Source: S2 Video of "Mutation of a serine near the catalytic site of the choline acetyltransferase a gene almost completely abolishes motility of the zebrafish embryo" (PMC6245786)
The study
The authors characterise tk64, a recessive zebrafish mutant from an ENU mutagenesis screen. It carries a missense change (serine 102 to arginine) in chata, which encodes an enzyme that makes the neurotransmitter acetylcholine. They map the mutation, examine muscle and neuromuscular junctions, test mRNA rescue and model the protein.

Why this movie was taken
It is the mutant recording of a touch-response test; a companion movie (S1 Video) shows wild-type embryos. The embryos are chata tk64 mutants at 48 hours post-fertilization, out of the chorion (the paper says homozygotes are dechorionated by hand). Single greyscale transmitted-light view, no fluorescent marker; four embryos are visible in a round dish. A dark round spot with a bright halo and a shadow is probably the touching tool meeting the water surface, but the paper does not label it. Frame interval, playback speed and scale are not given; many frames are repeats (about 454 distinct of 1364).

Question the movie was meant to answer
How do embryos of this genotype respond when touched at 48 hours?

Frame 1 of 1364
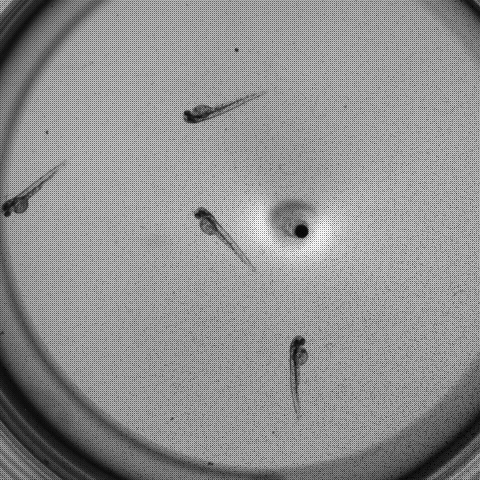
These four 48-hour embryos carry the sensory-to-muscle pathway that the touch test interrogates. In wild-type zebrafish of this age, Rohon-Beard neurons sense touch on the trunk and tail and trigeminal neurons sense it on the head. They excite hindbrain and spinal circuits, including the Mauthner cells, which recruit motor neurons on one side for a fast body bend, followed by alternating bends that drive swimming. Every bend depends on motor neurons releasing acetylcholine onto nicotinic receptors on the trunk muscle. Choline acetyltransferase makes that transmitter from choline and acetyl-CoA, so the serine-to-arginine change could weaken the final step even if touch is sensed normally. A weak response alone would not separate failed transmission from a sensory, central or muscle defect.

At this moment the embryos have apparently normal gross body plans: head with pigmented eyes, round yolk with its extension, and a long, nearly straight trunk and tail, with no bend under way. Straightness fits relaxed muscle, though one frame cannot tell rest from inability to move. The probable tool is near the central embryo, beside its trunk and tail, without visible contact, so this serves as the pre-touch baseline. The other three lie well away and offer untouched comparisons.

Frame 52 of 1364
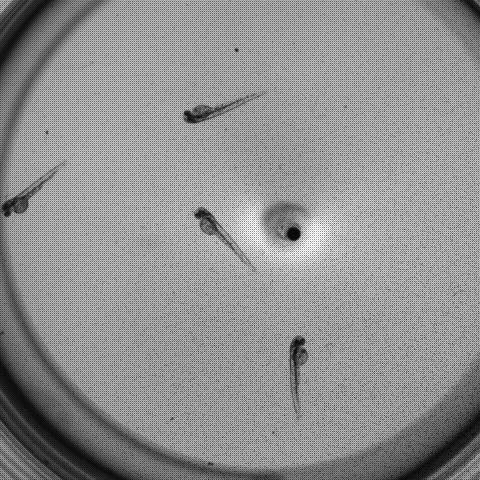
None of the four embryos moves over this interval: each keeps its position and its straight trunk, with no twitch or bend in the sampled frames. The probable tool edges toward the tail half of the central embryo but still shows no visible contact, so its Rohon-Beard neurons have probably not yet been stimulated, and the touch reflex remains untested.

This stillness does not yet point to failed acetylcholine transmission. Wild-type embryos of this age, past the early spontaneous coiling stage, also rest for long periods between brief bouts of swimming. Nor does the lack of response to the approaching tool say much, since the water disturbance may be too weak and the lateral line is still immature. The embryo is also not being visibly pushed or carried by water flow, which gives a stable reference for separating an active, muscle-driven bend from passive displacement once contact comes.

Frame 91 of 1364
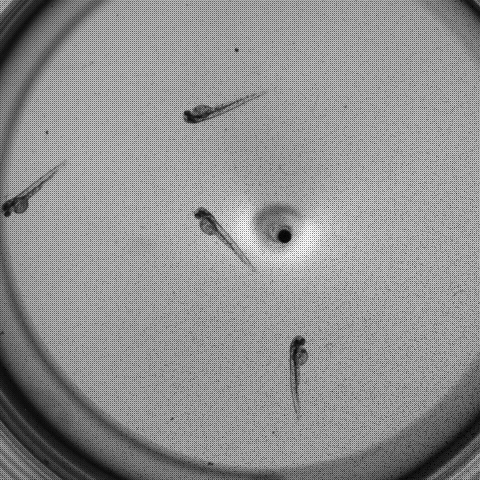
The central embryo stays at rest as the probable tool comes closer to its trunk and tail: its body axis remains straight, its tail tip stays in place, and the other three embryos are equally still. With no visible contact, its Rohon-Beard endings have probably still not been pressed, so its motor neurons have had no touch-evoked command to pass on to muscle.

The bright rim around the tool now reaches the tail, but this is probably light bent by the curved water surface. The tool's submerged tip is not clearly resolved, so a very light touch cannot be excluded. A firm push should shift or bend this thin, flexible tail even if the muscle were paralysed, and no such passive displacement appears. The stillness therefore extends the baseline and does not yet test acetylcholine release.

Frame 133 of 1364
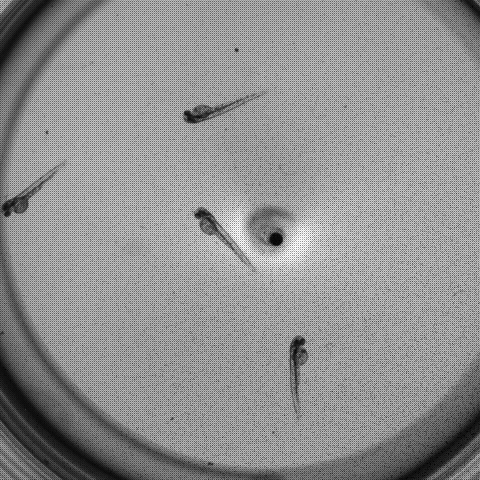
The central embryo still holds its trunk and tail straight and its tail tip in place while the probable tool creeps closer to its tail half. There is still a visible gap between them and no passive displacement, so its touch-sensing neurons have probably not yet been driven and the reflex remains untested.

The other three embryos are also motionless, so no spontaneous bout has appeared in any of the four so far. That would fit motor neurons releasing too little acetylcholine to make the trunk muscle contract, but it also fits ordinary rest, and the unknown playback speed means we cannot say how long they have been quiet. What the interval does show is that the tool's slow approach alone neither evokes a bend nor drags the embryo, so any abrupt bend after contact would stand out from this baseline.

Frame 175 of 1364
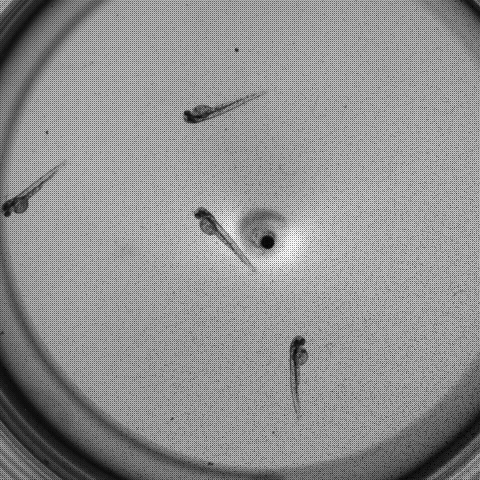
The central embryo remains at rest, its trunk straight and its tail tip in place, as the probable tool moves still nearer to its tail half. The other three embryos do not move either. The shadow around the tool now reaches the edge of the trunk, but the dark spot is still separated from the body and the tail has not been pushed. The skin holding the Rohon-Beard endings has therefore probably not been indented enough to make them fire, although a very light touch by an unresolved tip remains possible.

Nothing here yet distinguishes a motor system that cannot act from one that has not been called on. If contact comes on this side, it will fall on trunk or tail skin served by Rohon-Beard neurons, which in wild-type embryos of this age usually triggers swimming away. That makes the coming contact a test of the whole pathway, including acetylcholine release onto muscle.

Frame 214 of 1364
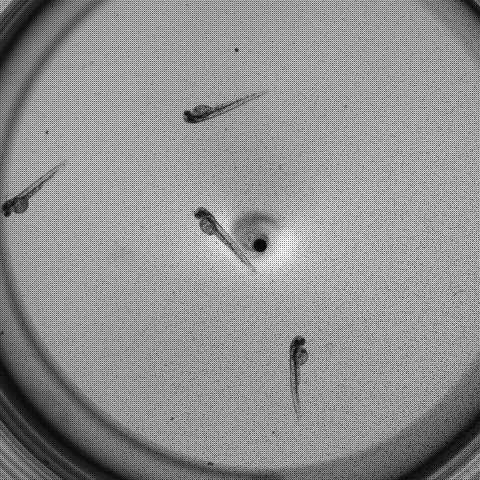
The central embryo is still at rest: its trunk stays straight and its tail tip in place while the probable tool closes to roughly a trunk's width from the rear part of the tail. The three untouched embryos are equally still. The Rohon-Beard endings in the tail skin have probably not been pressed yet, because there is still a visible gap and this thinnest, most easily moved part of the body has not shifted.

The tool is now level with the rear tail, so the tail skin is the likely contact site. In wild-type embryos, a tail touch usually sends the animal swimming forward, away from the stimulus, which requires alternating contractions along both sides of the trunk. Sustaining those bends would need repeated acetylcholine release, so whether a bend starts and whether it is followed by others will both be informative. For now, the continued quiet says nothing firm about transmitter supply.

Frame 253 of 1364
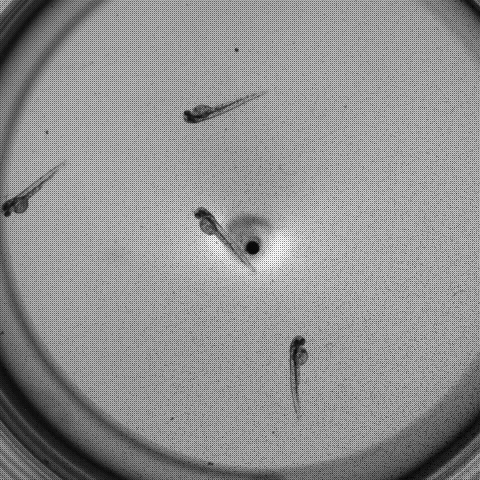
The central embryo still makes no bend, although the probable tool has now come almost up against the side of its rear tail. Its trunk stays straight and its tail tip keeps its place throughout, and the three untouched embryos remain still. Only a sliver of space separates the dark spot from the tail, so the edge of the transparent fin fold could already be brushed. In zebrafish, Rohon-Beard endings extend into the fin fold skin, so a light brush might excite some of them without moving the body.

If that has happened, the silence would be a first missed response, but it could mean a sub-threshold stimulus just as well as too little acetylcholine at the muscle. The tail has not been pushed sideways, so firm contact probably has not occurred, and the pathway's output still cannot be judged.

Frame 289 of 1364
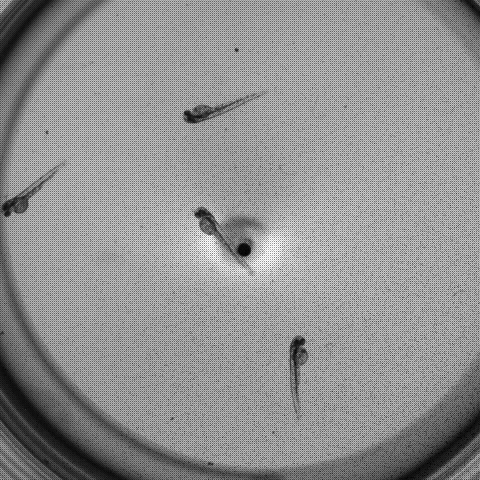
The central embryo is now probably being touched, and its tail yields without any visible swimming response. The tool has closed the remaining gap and meets or overlaps the side of the tail, while the rear tail and its tip shift slightly away from it. The head and yolk stay almost in place. This small displacement builds gradually as the tool advances, with no abrupt bend, no bend to the other side and no forward movement, so it looks like a passive push. Some of the apparent shift could come from light bending at the curved water surface.

If contact is real, Rohon-Beard endings in the tail skin are probably being stimulated, but only for a few frames so far, so it is too early to call this a missed response. The stimulus is probably strong enough in principle: in the companion movie the tool advances at the same speed across the field, and the wild-type embryo it meets beside the head and yolk throws itself into a tight bend within about fifteen frames of first moving. A tail touch usually evokes a milder, forward swim, so the two contacts are not identical. The other three embryos remain still.

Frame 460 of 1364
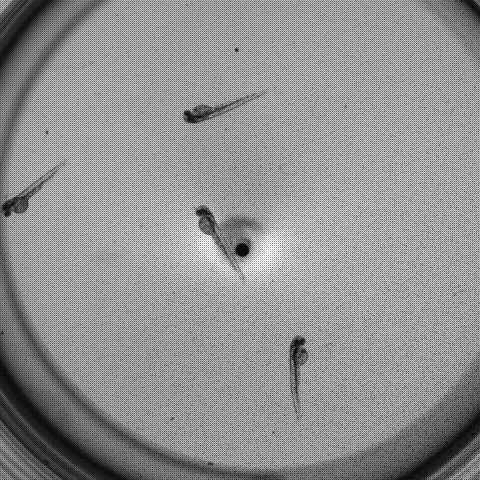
The central embryo is pushed aside and then swings weakly back and forth, but it does not swim away. Its body turns by about 14 degrees around the yolk region, the tail moving away from the probable tool and the head the other way, so real displacement now looks more likely than the optical shift I allowed for earlier. The first part of this turn follows the advancing tool and is passive.

The tool stops soon after contact, near frame 304, yet the embryo keeps moving. Around frames 322 to 337 its rear trunk swings back toward the tool and its head shifts with it; the trunk then drifts away again and makes a smaller return near frames 376 to 388, before settling by about 400. These two returns could be elastic rebound of the stiff notochord against a tool that still quivers slightly. They are slower than the tool's quiver, though, and come about 50 frames apart, so brief, feeble contractions are also plausible.

In the companion movie a tool moving at the same speed drives the wild-type embryo into a tight bend and sustained swimming, which makes the absence of escape here informative. Too little acetylcholine at the muscle would explain it. The three untouched embryos stay still.

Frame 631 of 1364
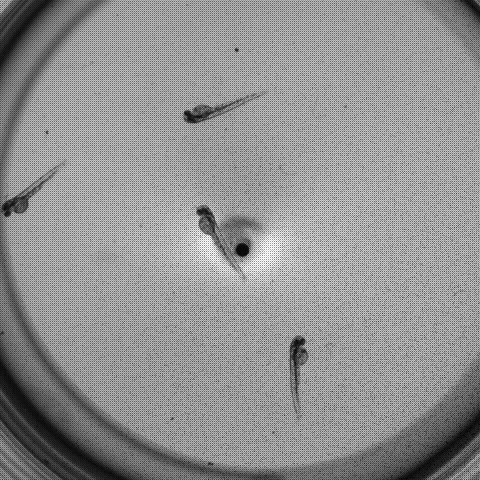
The central embryo, after about 130 quiet frames, abruptly bends a little and starts a faint rhythmic movement, but it still does not swim. Near frames 529 to 541 the mid-trunk shifts away from the probable tool while head and tail tip shift toward it, each by only about 1 to 2% of body length. The tail tip draws slightly headward and the tail looks a little broader, as if the body has also rolled. The curve does not simply hold: it relaxes and returns about every 30 frames, with some four peaks before the interval ends.

The tool is at rest and the three untouched embryos show no such rhythm, so tool movement and shaking of the dish do not explain it. A passive tail settling would not cycle. Weak, repeated muscle contraction is therefore the best reading, and it means some acetylcholine probably still reaches its receptors.

The cycle is close to the wild-type tail beat in the companion movie, about 35 frames, but there the tail sweeps roughly a quarter of a body length. The spinal circuits may thus be issuing a swim rhythm that the muscle barely expresses. Because the embryo lies on its side, part of each left-right bend is hidden along the line of sight.

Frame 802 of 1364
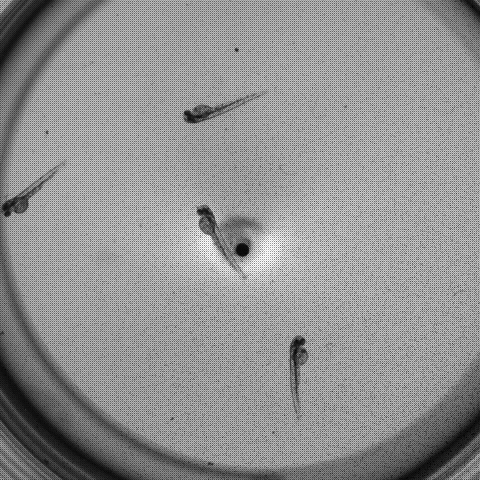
The central embryo keeps flexing faintly and rhythmically, about six cycles of roughly 30 frames each, but still does not swim. In each cycle the head and tail tip move slightly toward the probable tool while the mid-trunk moves away, so the body bows as a whole; the tail tip travels only about 1% of body length. The underlying curve deepens until about frame 730 and then begins to ease.

The tool and the three untouched embryos are steady, which supports contraction of the touched embryo's own muscle rather than passive settling. The heartbeat is an unlikely source, because no such movement was visible before contact or in the other animals.

A sustained rhythm needs touch neurons, spinal circuits and motor neurons that work at least in part, and muscle that can still shorten. What is missing is force: wild-type swimming runs at a similar tempo with bends more than ten times larger. This pattern fits motor neurons that fire but release too little acetylcholine on each cycle, although weak muscle would look the same. The deepening curve suggests sustained tone, a roll of the body, or both.

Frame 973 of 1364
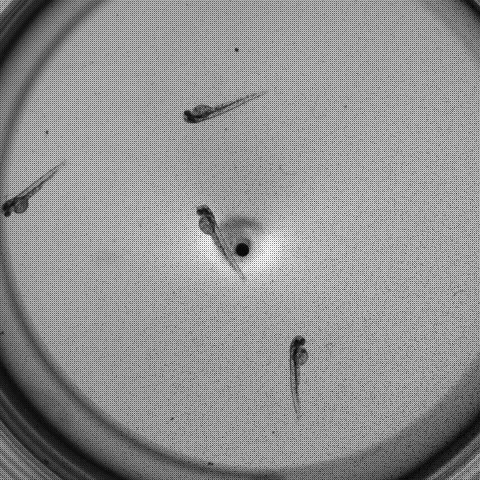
The central embryo partly loses its shallow curve while the faint rhythmic flexing continues, and it still does not swim. Its tail straightens and re-curves several times, about four or five cycles, as the average posture moves back toward straight. The cycles are now slower, roughly 35 to 40 frames each, but not clearly smaller.

The slowing suggests that the drive from spinal circuits is waning, much as a swim bout slows before it ends in other preparations. Because the flexions do not obviously shrink, there is no sign here of transmitter running down from cycle to cycle; output looks uniformly low. That would fit motor neurons working with a small but steady supply of acetylcholine, with the elastic notochord probably restoring the straight axis between contractions and as tone fades.

The probable tool stays put and the three untouched embryos are motionless, so the movement still belongs to the touched animal. No large bend or forward travel appears. Alternation between left and right cannot be judged, because an embryo on its side bends mostly toward and away from the camera.

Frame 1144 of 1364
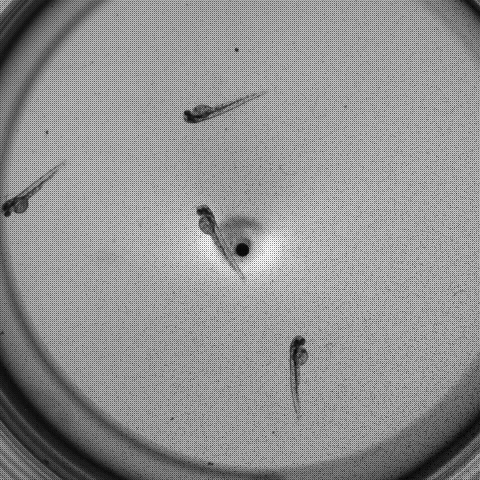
The central embryo is still flexing faintly, about four more cycles, although it looks nearly straight and does not travel. Each small bow of the trunk and tail now takes about 45 frames, against about 30 at the start of the bout, while the probable tool and the three untouched embryos stay steady.

This persistence matters for where the fault lies. A tool resting in place probably gives the Rohon-Beard neurons little fresh drive, so the rhythm is more likely to be carried by the spinal circuits themselves, as in a swim bout that outlasts its trigger. Those circuits therefore seem able to run for many cycles, and each cycle still produces a trace of muscle shortening, so transmission appears weak rather than absent.

The flexions remain tiny and have not grown into swimming. In the companion movie the wild-type embryo keeps up large tail beats for more than a thousand frames after its touch, at a steady tempo of about 35 frames. Low output per cycle, more than loss of the rhythm, separates this mutant from that animal, though weak muscle could still contribute.

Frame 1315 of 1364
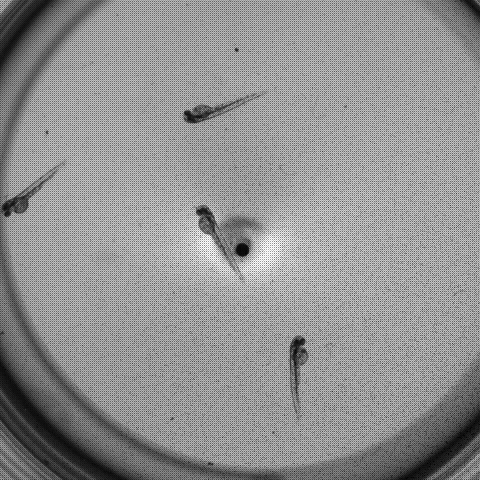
The central embryo makes one more faint flexion, near frame 1187, and then the rhythm stops. By about frame 1230 its tail has straightened and narrowed a little, its tip moving slightly tailward, and from then on it lies quiet. The probable tool has not moved, and the untouched embryos remain still.

The rhythm therefore ran for about twenty cycles, slowed, and ended, leaving a straighter body behind. That is how an active bout with underlying muscle tone would finish: when motor drive ceases, the muscle relaxes and the elastic notochord restores the axis. A passive tail slipping free of the tool could produce the final straightening alone, but not the cycles before it.

No frame shows a large bend or escape. With sensory and spinal circuits apparently able to produce a bout, the weak link is probably motor output, either acetylcholine release or the muscle's response to it. The chata mutation makes release the likelier site, but telling the two apart needs other evidence, such as mRNA rescue or direct muscle stimulation.

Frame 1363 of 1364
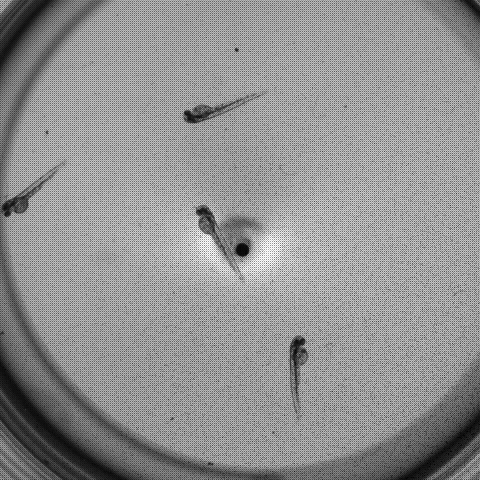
The central embryo ends the recording at rest: its body stays straight beside the stationary probable tool, its tail tip keeps its place, and the faint rhythm does not return. The three untouched embryos are also still. With no new push, the touch neurons probably received little fresh drive, so this final quiet adds little about acetylcholine supply.

Taken together, the touched embryo was turned by the tool, made no escape, and instead produced a long series of very small rhythmic flexions before falling quiet. At 48 hours this is the outcome expected if the mutant enzyme leaves motor neurons some acetylcholine but too little to drive strong trunk contraction. The rhythm argues against a complete block of transmission or a purely sensory failure. The movie cannot separate weak release from weak muscle, and only one embryo was tested. A tool moving at the same speed makes the companion wild-type embryo escape, although it meets that animal beside the head and yolk rather than on the tail; the rescue experiment must carry the rest of the causal argument.

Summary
Touch on the trunk or tail normally excites Rohon-Beard neurons, which recruit hindbrain and spinal circuits. Motor neurons then release acetylcholine, made by choline acetyltransferase, and trunk muscle bends the body from side to side. With no frame interval or playback speed given, frame numbers serve as times.

From frame 1 to about 270, all four mutant embryos rested with straight bodies while the probable tool approached the central one. By frame 289 the tool met its tail, which yielded. The tool stopped near frame 304, but the body, turned by about 14 degrees in all, swung weakly back toward the tool near frames 322–337 and 376–388 before settling by 400. Near frame 529 the embryo abruptly bowed a little and began a faint rhythm of whole-body flexions, about twenty cycles, slowing from roughly 30 to 45 frames each. The underlying curve peaked near 730 and then eased; the rhythm ended near 1200, and the embryo lay straight and quiet from about 1230 to 1363. No frame showed a large bend or swimming away. The untouched embryos stayed still throughout.

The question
The movie answers this for one embryo: the touched chata mutant does not escape, but it is probably not completely paralysed. Its flexions move the tail tip by only about 1% of body length per cycle (frames 529–1200), while neither the tool nor the untouched embryos move with them. In the companion movie a tool moving at the same speed makes a wild-type embryo bend tightly and swim for more than a thousand frames, with tail sweeps of about a quarter of a body length every 35 frames or so. The mutant thus appears to produce a swim-like rhythm with very little force. This fits too little acetylcholine reaching muscle and makes a purely sensory failure unlikely; weak muscle could look similar. The two embryos were touched at different places, beside the head and yolk in the wild type and on the tail here, and each genotype is represented by one touched animal.

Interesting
1. The faint rhythm (frames 529–1200) has a period close to wild-type swimming, so the spinal swim circuit may be running while the muscle barely follows. Its late start, some 240 frames after contact, leaves open whether the touch triggered it directly. Confidence that it is active movement is fairly high, that it is swimming moderate. Motor-nerve and muscle recordings, with and without a nicotinic blocker, would test it.

2. The flexions slow but do not clearly shrink over about twenty cycles. Output therefore looks low from the start rather than run down by use, unlike the rapsyn mutant twitch once, whose contractions weaken within a few tail bends [PMC4408355]. Confidence is moderate: the central embryo's yolk profile suggests that it lies on its side, so left-right bends point partly toward or away from the camera and their true size and alternation are hidden. Simultaneous side and top views would resolve it.

3. All four mutants keep straight, apparently normal body plans despite little movement. Axis form may therefore need little cholinergic activity by this age, although earlier movement, residual enzyme activity or maternal chata product cannot be excluded; confidence is moderate. Tracking early coiling and later body shape, with maternal-zygotic mutants if obtainable, would test it.

